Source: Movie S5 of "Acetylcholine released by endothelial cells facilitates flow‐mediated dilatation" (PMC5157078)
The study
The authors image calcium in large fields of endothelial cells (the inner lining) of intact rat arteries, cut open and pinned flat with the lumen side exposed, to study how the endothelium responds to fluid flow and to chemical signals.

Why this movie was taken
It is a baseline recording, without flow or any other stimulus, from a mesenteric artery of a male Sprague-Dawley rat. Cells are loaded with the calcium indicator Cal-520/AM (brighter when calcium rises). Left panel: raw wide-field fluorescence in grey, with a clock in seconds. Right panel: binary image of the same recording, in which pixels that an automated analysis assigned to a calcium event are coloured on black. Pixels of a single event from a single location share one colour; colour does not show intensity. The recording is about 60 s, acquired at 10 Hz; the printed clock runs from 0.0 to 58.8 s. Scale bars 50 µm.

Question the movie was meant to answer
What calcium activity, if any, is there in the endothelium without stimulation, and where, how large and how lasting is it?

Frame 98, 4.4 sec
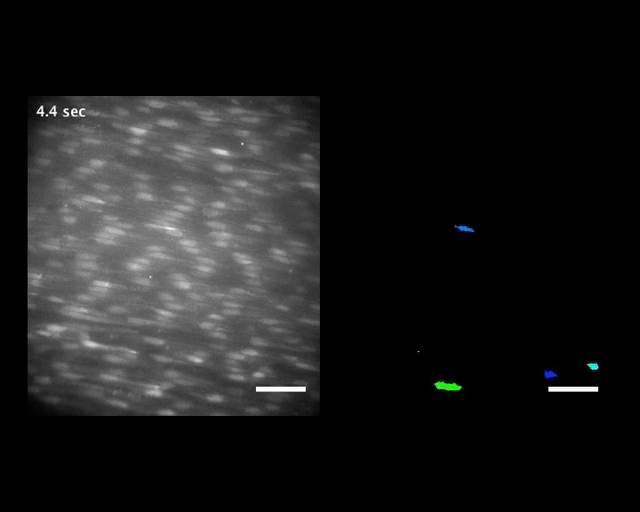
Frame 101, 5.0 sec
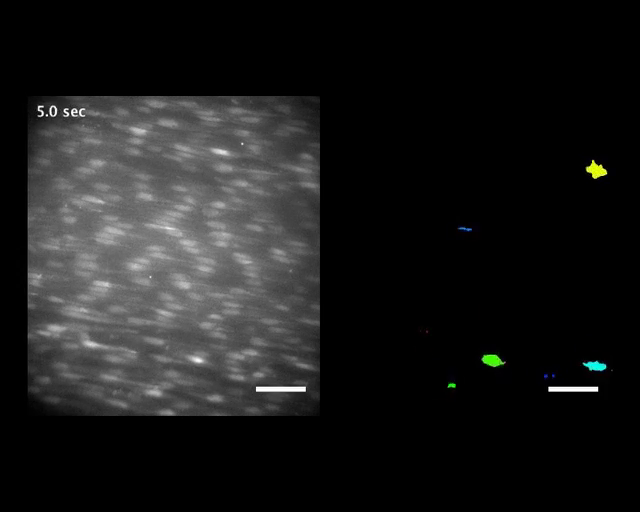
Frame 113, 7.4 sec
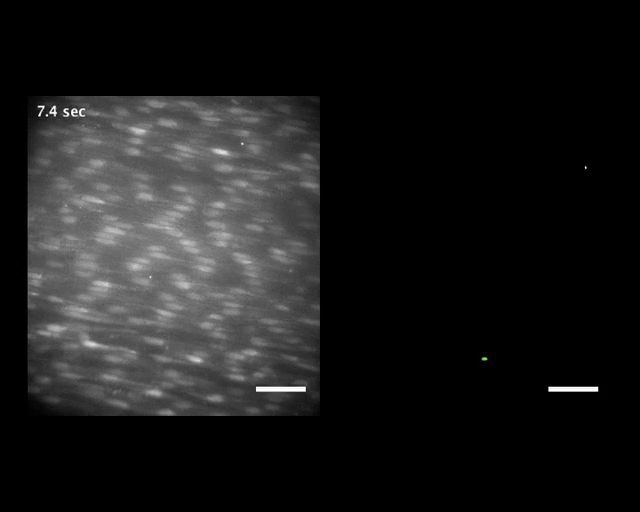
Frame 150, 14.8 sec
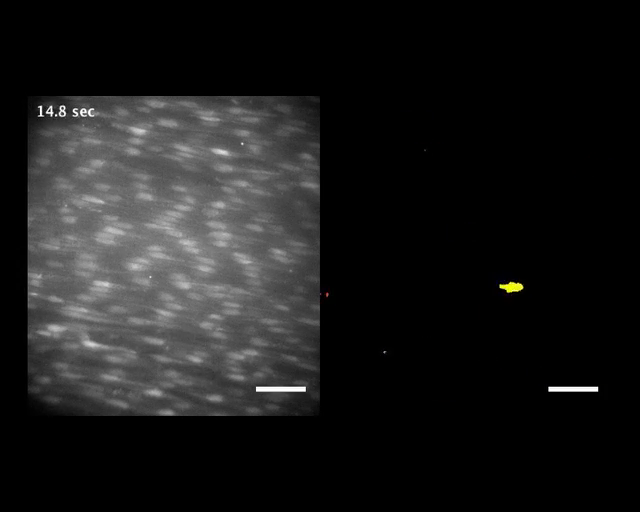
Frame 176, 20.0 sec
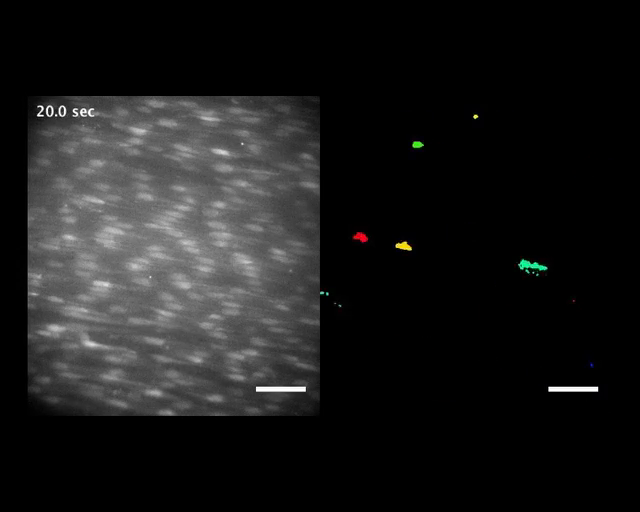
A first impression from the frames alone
Possible population rhythm of about 7-8 s in the resting endothelium. Seen: busy moments with several active sites fall near 4.4-5.0, 11.6, 20.0, 27.2-28.6, 33.6-34.4, 41.0, 49.6-51.0 and 57-58.8 s. Sparse moments fall near 7.4, 13.4, 17.4, 23-25, 39-40, 43.6-45 and 53.6-55.8 s. Peak-to-peak gaps are about 6.5-9 s across eight peaks. The notes compared the lulls with random timing, but unevenness of counts is not a test for a preferred period. Inference: weak synchrony among cells with similar recovery times, or a shared slow drive such as residual smooth-muscle vasomotion acting through stretch or myoendothelial contacts. The peaks were picked by eye from irregularly sampled frames, so chance remains a serious alternative.

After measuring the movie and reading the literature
Apparent 7–8 s endothelial calcium rhythm is unproven
In one 59-second recording of resting artery lining, calcium flashes come in busy and quiet spells, but about 60 active sites flashing independently would often look as rhythmic, so a tissue-wide 7–8 second beat is not established, although a weak one could be missed.

The decisive tests, longer resting recordings from several arteries and recordings with smooth-muscle contraction blocked, cannot be run here. The surrogate test that could be run did not support a rhythm.

Without flow or drugs, scattered cells in this mesenteric endothelium flash with calcium for a few seconds. I measured all 295 frames of the single resting movie: 121 scored events at 63–65 sites. Busy and quiet spells are real, with none to eight sites active and the strongest period at 7.2 s. But only 3 of 7 gaps between objective area peaks lie within 6.5–9 s, and the two halves prefer different periods.

If each site keeps its pattern but is shifted independently in time, band power equals the real value in 12–16% of trials, and the strongest peak at any period in 35–39%. Some related measures are closer to significance: raw traces p = 0.05–0.08, onset phase p = 0.017 in band but 0.099 across periods. The raw result disappears after merging neighbours. A beat shared by all cells would have been found in 98% of trials, one shared by half in 38%.

Is there a common drive? Sites within about 60 µm flash together more than chance. For 1,302 pairs more than 100 px apart the mean correlation is zero, and block shifts absorb the extra bunching. Against this, the left and right halves co-vary (p = 0.007; with a 100 px gap, p = 0.014), while top and bottom do not. Distant co-activity is thus not excluded. Tissue motion has no 7 s peak and no link to activity. Unscored tissue brightens with activity (r = 0.51), which I infer is mostly light spread, since each event casts a halo out to about 90 px.

At single sites, 24 of 52 repeat intervals fall at 6–10.5 s, against 11.4 expected, p = 0.0017 after window scanning; with larger events, 14 of 40, p = 0.18. Recovery time could explain this without synchrony; that cause is untested.

The paper's Figs 1 and 5–8 and text give rates, sizes and maps, not basal population timing. The nearest other paper opened, PMC9170162, concerns agonist-evoked correlation with distance.

Conclusion, for this one field: uneven activity confirmed, period not established, shared drive not supported but weak forms not excluded.

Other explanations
1. Weakly synchronised cells with similar recovery times, about 8%. For: same-site repeat intervals fall at 6–10.5 s in 24 of 52 cases, against 11.4 expected after shuffling site labels; p = 0.0017 corrected for scanning windows. Against: only 28 of 63 sites repeat; with larger events it is 14 of 40 (8.0 expected), scan p = 0.18; raw traces p = 0.04 uncorrected and mean single-cell autocorrelation has no peak near 7 s. A recovery time would do this without any shared rhythm.

2. Shared slow drive (vasomotion, stretch, myoendothelial contact), about 5%. Against: distant-pair result above; quiet-tissue motion has sd 0.012–0.016 px, no 7 s peak, r = 0.07–0.08 with activity (p > 0.5), with a planted 0.1 px shift recovered; authors state lack of smooth-muscle tone/rhythmicity. For: left/right co-variation; unscored-tissue brightness peaks at 7.45 s (AR p = 0.038) and follows scored area (r = 0.51, p = 0.022). The needed test, recording with contraction blocked, cannot be run here.

3. That brightness is light spread from active cells, likely. Over 72 events dF falls from 19% at the site to 0.35% at 25–40 px, 0.15% at 60–90 px, and is not different from zero beyond 90 px. More than 50 px from activity r = 0.32–0.35 (null 95% limit 0.36), although this trace still peaks at 7.7 s.

4. Lamp or threshold flicker, about 3%. Multiplicative brightness: no 7 s peak, r = 0.03 with activity.

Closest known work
Nearest opened: PMC5157078 (source): same basal events and per-site rates; no population timing.

PMC9170162 (opened at keyword passages): cell-to-cell correlation against distance, compared with random data, in intact resistance arteries; agonist-evoked rather than basal, no 7–8 s rhythm in the passages read.

PMC6891240 (opened at keyword passages): spontaneous local endothelial signals in rat mesenteric artery, attributed to IP3 receptors; counts, not rhythm.

PMC7418934 (abstract only): vasomotion in rat mesenteric arteries under phenylephrine; stimulated smooth muscle.

PMC12243451 (abstract only): spread of IP3-evoked calcium signals between endothelial cells.

Left as new: nothing established; at most an unconfirmed same-site repeat interval of 6–10 s in one movie.

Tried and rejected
First motion estimate included the static scale bar and part of the clock; repeated without them and on quiet tissue only. The 6.8 s peak in whole-field sideways shift vanished once active cells were masked. My earlier wording that cells more than 60 µm apart are not synchronised was too strong and is withdrawn, because the left and right halves co-vary. My earlier account of same-site intervals as mainly an after-the-fact window is corrected: it survives a window scan with all events, but not with larger events. Raw event-peak p = 0.03 and S9 atropine p = 0.013 were not robust. S1, S3, S4, S6 and S7 not opened: stimulated, with at most short baselines according to their legends.

